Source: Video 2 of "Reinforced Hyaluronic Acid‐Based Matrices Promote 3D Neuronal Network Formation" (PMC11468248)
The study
The authors grow mouse cortical neurons in very soft hydrogels held by printed box-shaped frames of poly(ɛ-caprolactone) (PCL) microfibres, with or without astrocytes, and compare how the cells fare in different matrices.

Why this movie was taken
It is one of two live recordings of the culture in HA-SH, a thiolated hyaluronic acid gel crosslinked with PEG-diacrylate. Primary cortical neurons from CD1 mouse embryos (E17) were mixed into the gel in a PCL frame, above a 2D layer of primary astrocytes from newborn CD1 pups. Single panel, digital phase contrast in an incubator microscope at 37 °C; greyscale, with no fluorescent marker, so no colour separates the two cell types. The frame has 10 fibre layers, about 10 µm fibres and 200 µm spacing. Images were taken every 5 min for 48 h; the printed clock (h:min) runs from 00:05 to 47:55. Scale bar 100 µm. Arrowheads are the authors' annotations.

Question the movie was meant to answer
How do the neurons and astrocytes behave in the reinforced gel over two days, in shape, position and relation to each other?

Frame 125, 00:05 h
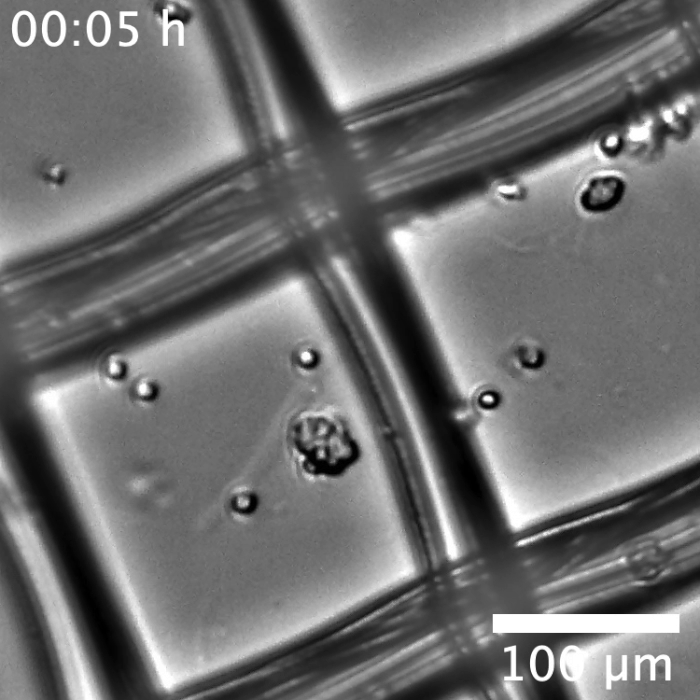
Embryonic cortical neurons are sitting in a soft hyaluronic acid gel, a simplified version of the hyaluronan-rich matrix of brain, with PCL fibres bearing the load the gel cannot. Dissociation strips E17 neurons of most of their processes, so they must rebuild them: actin-driven growth cones explore, and microtubules consolidate the neurites behind them. Hyaluronan offers little integrin adhesion, but a compliant mesh can still let thin neurites through. In other cultures, astrocytes support this growth with trophic factors, lipids and laminin-type matrix; they are also motile and can pull on what they grip. The recording asks whether the neurons extend processes and stay put, and whether astrocytes leave the layer below and meet them.

At this point the cells look mostly unpolarised. Single bodies about 10–13 µm across, probably neurons, are round and lack clear neurites, and their differing focus places them at different depths, as expected for cells suspended in a gel. A lumpy mass about 35 µm wide is probably an aggregate of incompletely dissociated cells, though debris or dying cells are possible. Faint lines beside it and in the neighbouring compartment may be thin processes or the edges of flat astrocytes; shape alone cannot settle which, or which round cells are alive.

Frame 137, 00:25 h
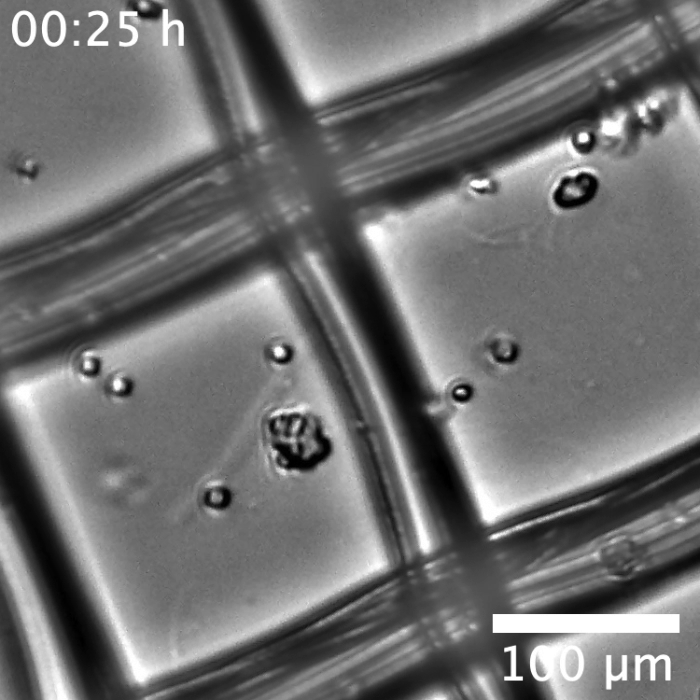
The cells are holding their places in the gel and have not started to build visible neurites. Neurons, aggregate and PCL fibres shift together by about 14 µm, so this is the construct or stage moving, not migration. Against the fibres, the single round cells hardly move and stay unpolarised. Twenty minutes is short for recovery: in flat cultures, dissociated cortical neurons usually take hours to turn lamellipodia and filopodia into stable neurites. Staying put fits bodies trapped in a mesh they do not grip, but cannot distinguish live, resting neurons from dead cells.

The lumpy mass changes slightly, its inner lobes rearranging and its outline tightening a little. Cells in it may be pulling on one another through cadherin contacts and cortical actomyosin, though blebbing or a small focus change could look similar. The faint lines travel with the cells, so they belong to the sample, probably cell processes or flat astrocyte edges, and none clearly lengthens.

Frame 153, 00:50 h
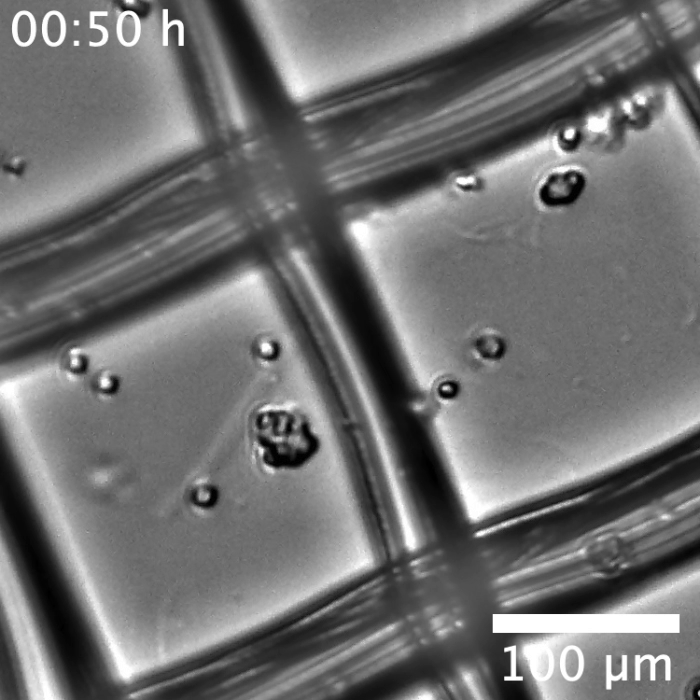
The neurons are still resting as rounded bodies in the hyaluronan mesh, with no visible neurite 50 minutes into the recording. They travel about 7–8 µm together with the PCL fibres, again the whole construct shifting, and keep their spacing to one another. The gel therefore holds them in place, but with neither outgrowth nor obvious breakdown their viability remains open.

The lumpy mass is the most active structure: its lower interior is reorganised into softer lobes while its overall width stays about the same. Cells in it are probably shifting against one another through cortical actomyosin, or blebbing as some die. The steady width gives no support to my earlier suggestion of tightening. Beside a fibre, the small irregular body next to a round cell becomes slightly brighter and more compact, possibly a cell edge testing the PCL, though a small change in focus could do the same. The faint lines stay put relative to the fibres without clear extension, so nothing yet shows astrocytes advancing toward the neurons.

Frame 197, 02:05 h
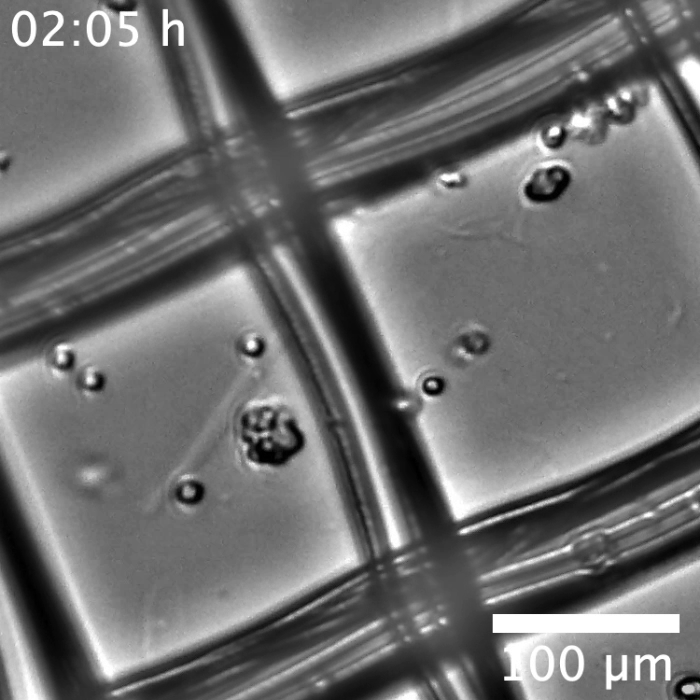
The neurons remain in their rounded, pre-neurite state at two hours. The single bodies travel about 8 µm with the PCL fibres but keep almost the same spacing, so the gel still confines them. In the fibre-bounded space beside the aggregate's, one body blurs and gains a pale patch on one side; a first protrusion is possible, but the soft outline fits a change in depth equally well.

The aggregate keeps remodelling gradually: its dark lower interior resolves into rounded lobes while its width stays near 35 µm. Slow sorting of living cells by cortical tension and adhesion could do this, as could swelling or blebbing of dying ones. The compact dark body near the upper fibre also changes, its pale centre shifting and its outline becoming more oval, so it is probably two or more cells.

The straight process beside the aggregate is slightly clearer but not obviously longer. The small body on the fibre does not spread, which weakens my suggestion that a cell edge was testing the PCL.

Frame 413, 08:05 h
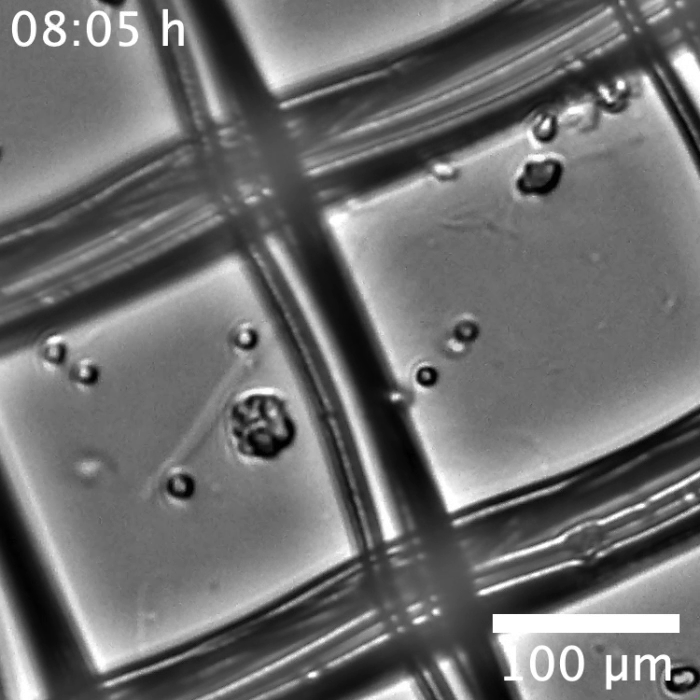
A neurite-like process grows out of the dark body near the upper fibre, the first clear outgrowth of the recording. At about 6:40 there is only a faint spot at its edge. A process with a dark, thickened tip is clear by 7:20, and by 8:00 the tip has gained roughly 35 µm in about an hour and lies about 40 µm from the body. The dark tip fits a growth cone, with actin probing the mesh and microtubules filling in behind it. The body turns from oval to angular over the same period and the cell above it becomes teardrop-shaped, so this cluster is alive and contracting.

The single neurons are still round and without convincing neurites at eight hours. They drift about 6 µm with the PCL fibres and keep their spacing. Poor adhesion or slow recovery could delay them, and death remains possible. The body with the pale patch now resolves into a round cell touching a small bright one, so my suggestion of a first protrusion there looks wrong.

The aggregate keeps its roughly 35 µm width while its lobes regroup, probably through actomyosin and adhesion, though prolonged blebbing still fits. The straight process beside it does not lengthen, and no astrocyte visibly arrives.

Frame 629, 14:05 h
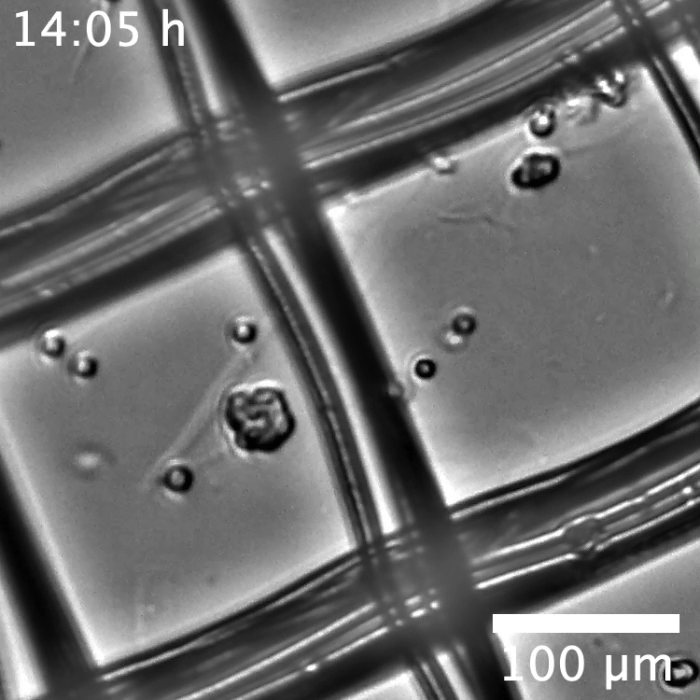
One single neuron has begun to polarise. From about 10:45 the round cell beside the aggregate pushes out a short dark point on the side away from it, making a teardrop by 12:05; the point draws back around 13:25 and is out again at 14:05. That fits actin-driven protrusion that microtubules have not yet stabilised. By about 13:25 a thin line also joins this cell to the aggregate, a fine process whose owner is unclear. The other single neurons stay round and keep their spacing as they drift about 4 µm with the PCL fibres; contrast alone cannot show whether they are alive.

The process from the dark body near the upper fibre persists. Its visible length reaches about 55 µm near 10:05, falls to about 33 µm at 11:05, then recovers as a curved line, so it advances and withdraws without being lost. The body itself returns from angular to a two-lobed oval.

The aggregate's small lobes give way to fewer, broader ones inside a scalloped outline 35–37 µm wide. Cells may be flattening against one another through cadherins and cortical actomyosin, although swelling of dying cells could look the same. In the compartment above, a faint streak is visible from about 11:25, perhaps a process, perhaps a focus change; no cell body arrives with it.

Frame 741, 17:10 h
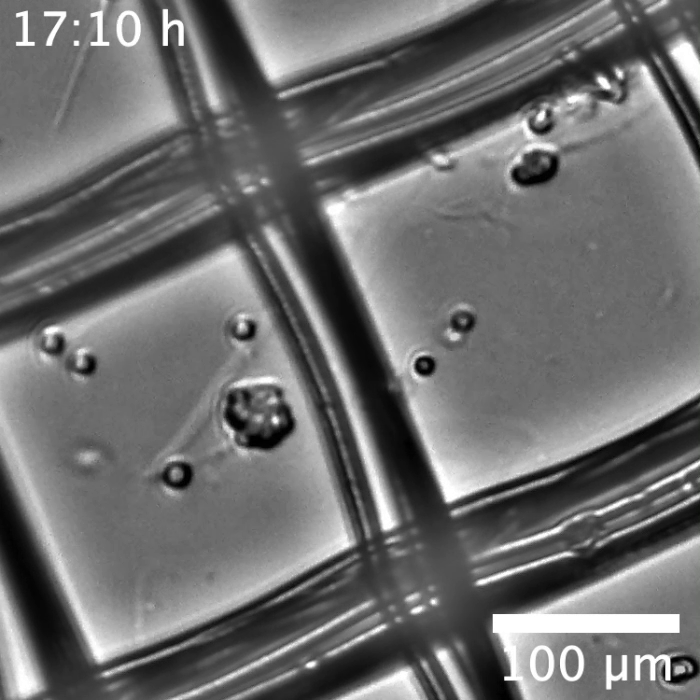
A cell beyond the field is probably extending a process through the compartment above the aggregate's: the faint streak becomes a straight line whose visible tip advances about 25 µm toward the PCL fibre, most of it after 15:50. That weakens my focus-change explanation, although its contrast still fluctuates. A microtubule-filled process led by an actin-rich tip could advance at this speed, but with no cell body in view it could be a neurite or astrocytic.

The process from the dark body by the upper fibre is still there: only a short dark stretch near the body stands out at 14:55, but by 17:10 it is again visible for about 50 µm at a changed angle. A flexible process that extends and withdraws fits this, as does movement through the focal plane.

The neuron beside the aggregate stays teardrop-shaped, keeping its pointed end away from the aggregate, while the thin line between the two becomes clearer by 14:55. The other single neurons remain round and keep their spacing, so outgrowth is not shared by all cells. The aggregate's broad lobes break up again into many small ones within a similar width. This reversal argues against the steady flattening or swelling I suggested, and fits continuing cortical motion or blebbing better.

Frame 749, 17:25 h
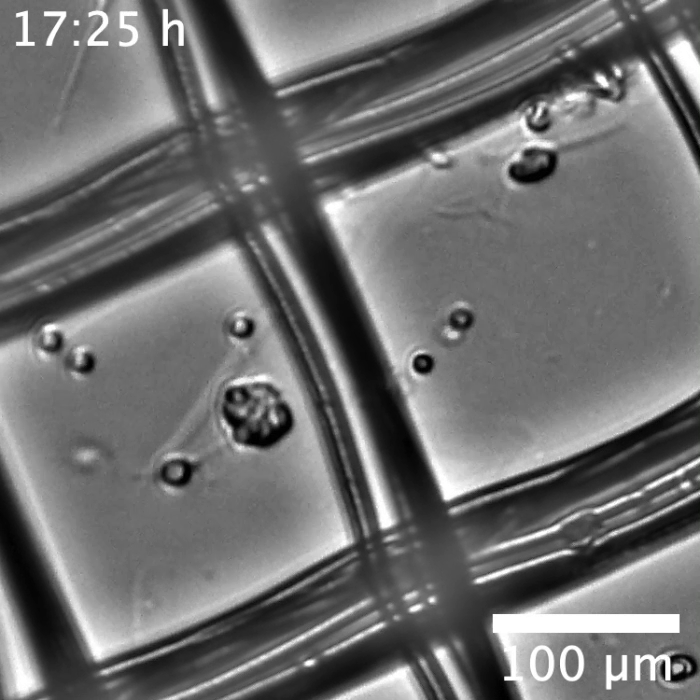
The aggregate is still mechanically active, and this short interval shows how fast: within 15 minutes a discrete rounded lobe appears at its upper edge and the small inner lobes regroup, while its width stays near 37 µm. Lobes appearing over minutes are quicker than most cell sorting, so they fit actomyosin-driven blebbing or cortical contraction better; neither tells us whether the cells are healthy or dying.

The round neuron beside the aggregate now has a short dark spur facing it, where a faint line already ran between them. This may be an early protrusion, or another cell's process crossing or touching it. The other single neurons stay round and move only about 1–2 µm with the PCL fibres.

Near the upper fibre, the thin line becomes more curved beside the dark body, consistent with a flexible, active process. In the compartment above the aggregate's, the process tip shows no clear advance; its earlier rate predicts only about 2 µm here.

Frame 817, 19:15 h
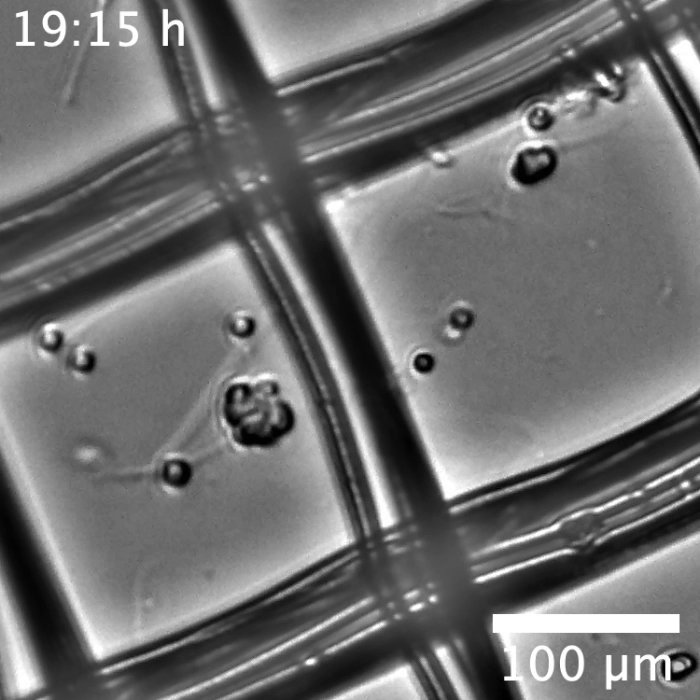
The neuron beside the aggregate now probably bears a neurite. A line leaves its pointed side soon after 17:25, is about 28 µm long by 17:50 and reaches about 36 µm, toward the blurred body, by 19:15. It starts where the short point had come and gone for hours, so that protrusion may at last have been stabilised by microtubules; a process from the aggregate running past the cell would look similar, because a thin line still joins the two. The short spur on the side facing the aggregate was brief and is gone.

The process in the compartment above the aggregate's cycles between retraction and regrowth. Its tip draws back around 18:45, is out to its full length again at 19:05, and by 19:15 ends about 13 µm short of that of 17:25 with a blunter end. A thickened, shortening tip fits a growth cone that lost its grip and was pulled back by actomyosin, possibly because hyaluronan offers little adhesion, though contrast there fluctuates.

The aggregate's inner lobes broaden into folds and small blebs bulge from its top. The dark body by the upper fibre becomes more compact while its process persists, and the other single neurons stay round.

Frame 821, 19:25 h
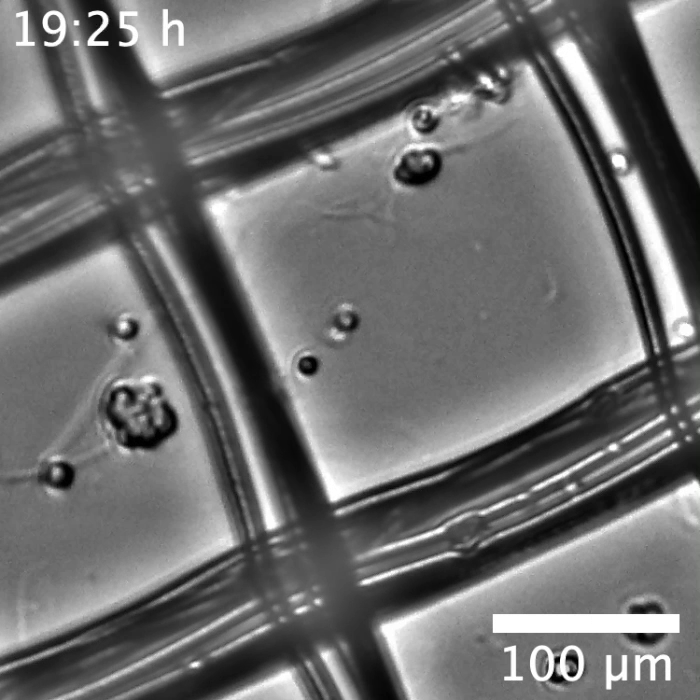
The construct has moved relative to the camera, but the cells have not migrated: neurons, aggregate and PCL fibres all travel about 62 µm the same way in ten minutes, and the single neurons keep their spacing to within 1–2 µm. The gel and its cells therefore ride with the frame. Cells newly visible on the fibres and in the lower compartment were brought into view by the shift, so they are not astrocytes arriving. The process in the compartment above has left the field, so its fate cannot be followed here.

Near the upper fibre, the dark body loosens from compact to a lobed oval. The process that has run from it toward the far corner since about 7–8 h now shows more clearly over its first 30–35 µm. Ten minutes is too short for new growth of that length at typical neurite speeds, so it has probably come into focus or straightened.

The aggregate's folds break into smaller lobes at the same width, continuing its minute-scale cortical motion. The other single neurons stay round.

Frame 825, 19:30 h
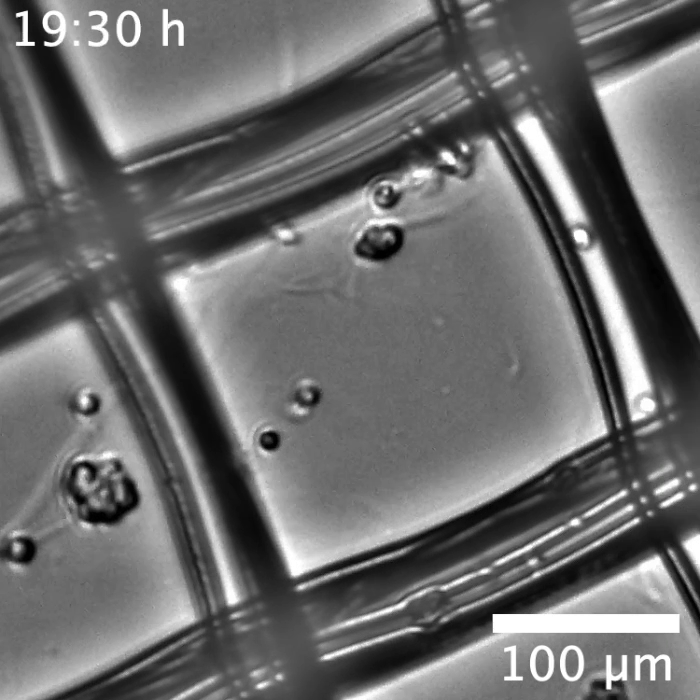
The culture rides with its frame again while its cells stay in place: neurons, aggregate and PCL fibres all travel about 45 µm together in five minutes, and the single neurons keep their spacing to within about a micrometre. The soft gel holds the cells without visible slip even during abrupt movement of the construct or stage. The neurons remain round, with no new neurite.

Within the aggregate, the inner folds regroup around a clearer rounded lobe on the side facing the upper neuron, while the width stays near 39 µm. That fits continuing actomyosin-driven cortical motion, healthy or dying. The dark body by the upper fibre changes its inner shading slightly, too little to call an event.

The line running from that body persists at about the same length and angle, supporting an existing process over a passing fluctuation. A faint streak in the compartment above it was carried into view, so its growth cannot be judged.

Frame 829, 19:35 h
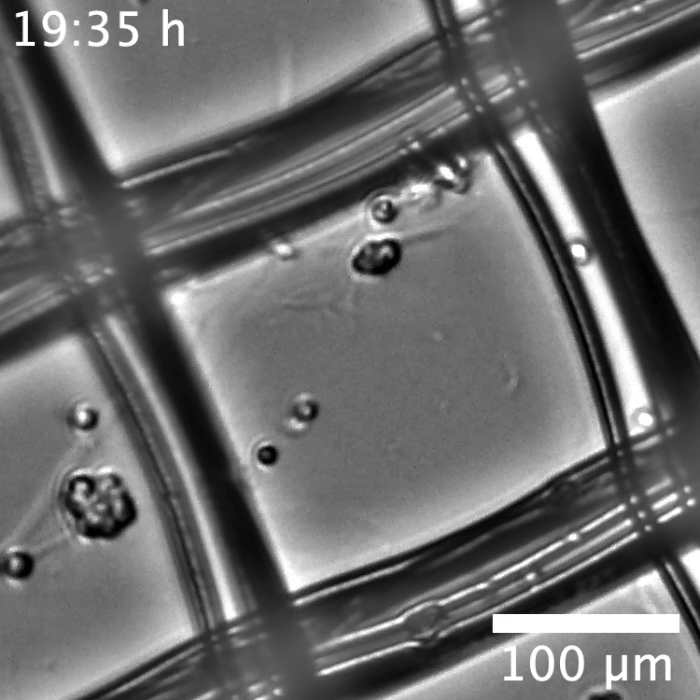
The neurons stay at rest in the hyaluronan mesh, and little biological changes in these five minutes. Neurons, aggregate and PCL fibres again travel together, now only about 8 µm, and the single cells keep their spacing to within about a micrometre. The abrupt displacement of the whole construct is therefore dying down without having shaken the cells loose from the gel, and no round neuron starts a neurite.

The aggregate's inner lobes shift slightly at a steady width of about 40 µm, consistent with its ongoing cortical motion or blebbing. The line running from the dark body near the upper fibre looks flatter and fainter at its far end. A flexible process may be bending, though a small focus change would do the same. The streak in the compartment above keeps its place relative to the fibre, so it shows no measurable growth, as expected over five minutes at the rate seen earlier in the other process.

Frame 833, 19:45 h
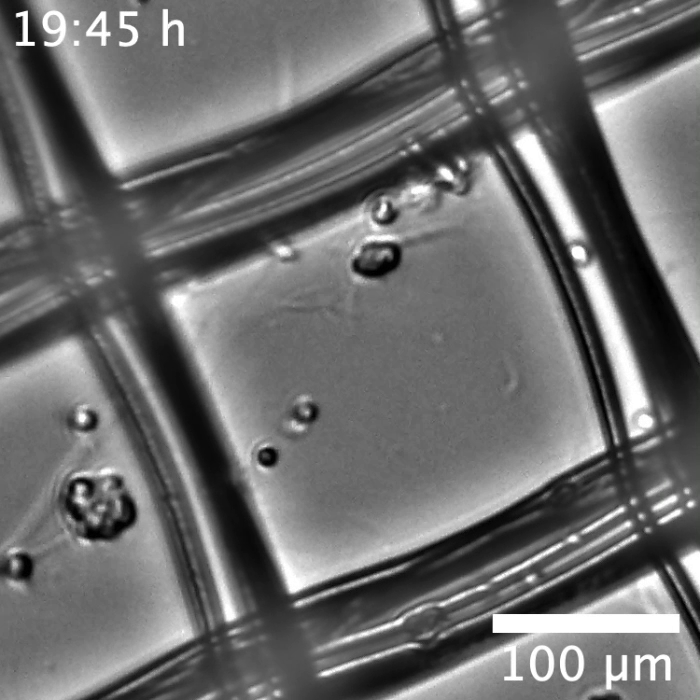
The culture has settled after the abrupt displacement: the neurons and PCL fibres drift only about 1 µm, the single cells keep their spacing, and none starts a neurite. The gel held them through the disturbance, with no sign of delayed recoil.

The liveliest place is the cluster beside the upper fibre. The dark two-lobed body becomes a smoother, blockier oval, and the pale centre of the round cell above it lengthens. Both fit small cortical contractions driven by actomyosin, though a cell turning or changing depth would look similar. The fine wavy line beside them changes its bends and side branch without net lengthening, as a thin, flexible process would if it were exploring or being tugged. The line toward the far corner is clear again at its far end, so its fading at 19:35 was not retraction.

The aggregate shifts its inner lobes only slightly at a width near 40 µm, and the streak in the compartment above does not advance.

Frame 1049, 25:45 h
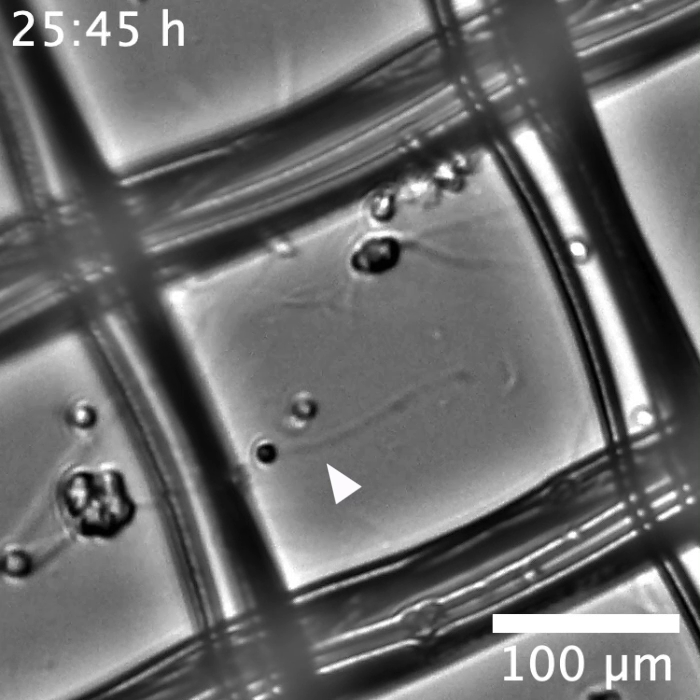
A neurite-like process is growing fast through the open gel, the strongest sign so far of living, growing cells in this matrix. No line is visible at 22:45; by 23:45 a process reaches about 50 µm beyond the dark round cell, then its tip gains roughly 27 µm and 35 µm in successive hours, ending about 115 µm away. The dark, thickened tip fits a growth cone, with actin probing the mesh and microtubules extending behind it. This pace suits an axon better than an advancing astrocyte. A second thickening forms about 75 µm out at 24:50 and stays there, possibly a varicosity.

The aggregate may be its source. By about 19:50 a faint line, not seen at 19:35, runs from the aggregate to the intervening fibre, and the new process emerges on the fibre's other side three hours later on nearly the same course, while the round cell barely changes. The fibre hides the join, so the round cell is not excluded.

Beside the upper fibre, a second process leaves the dark body between 24:15 and 24:35 and reaches about 75 µm by 25:15, then its visible part shortens. It diverges from the first, which is also clear. The aggregate keeps regrouping its lobes.

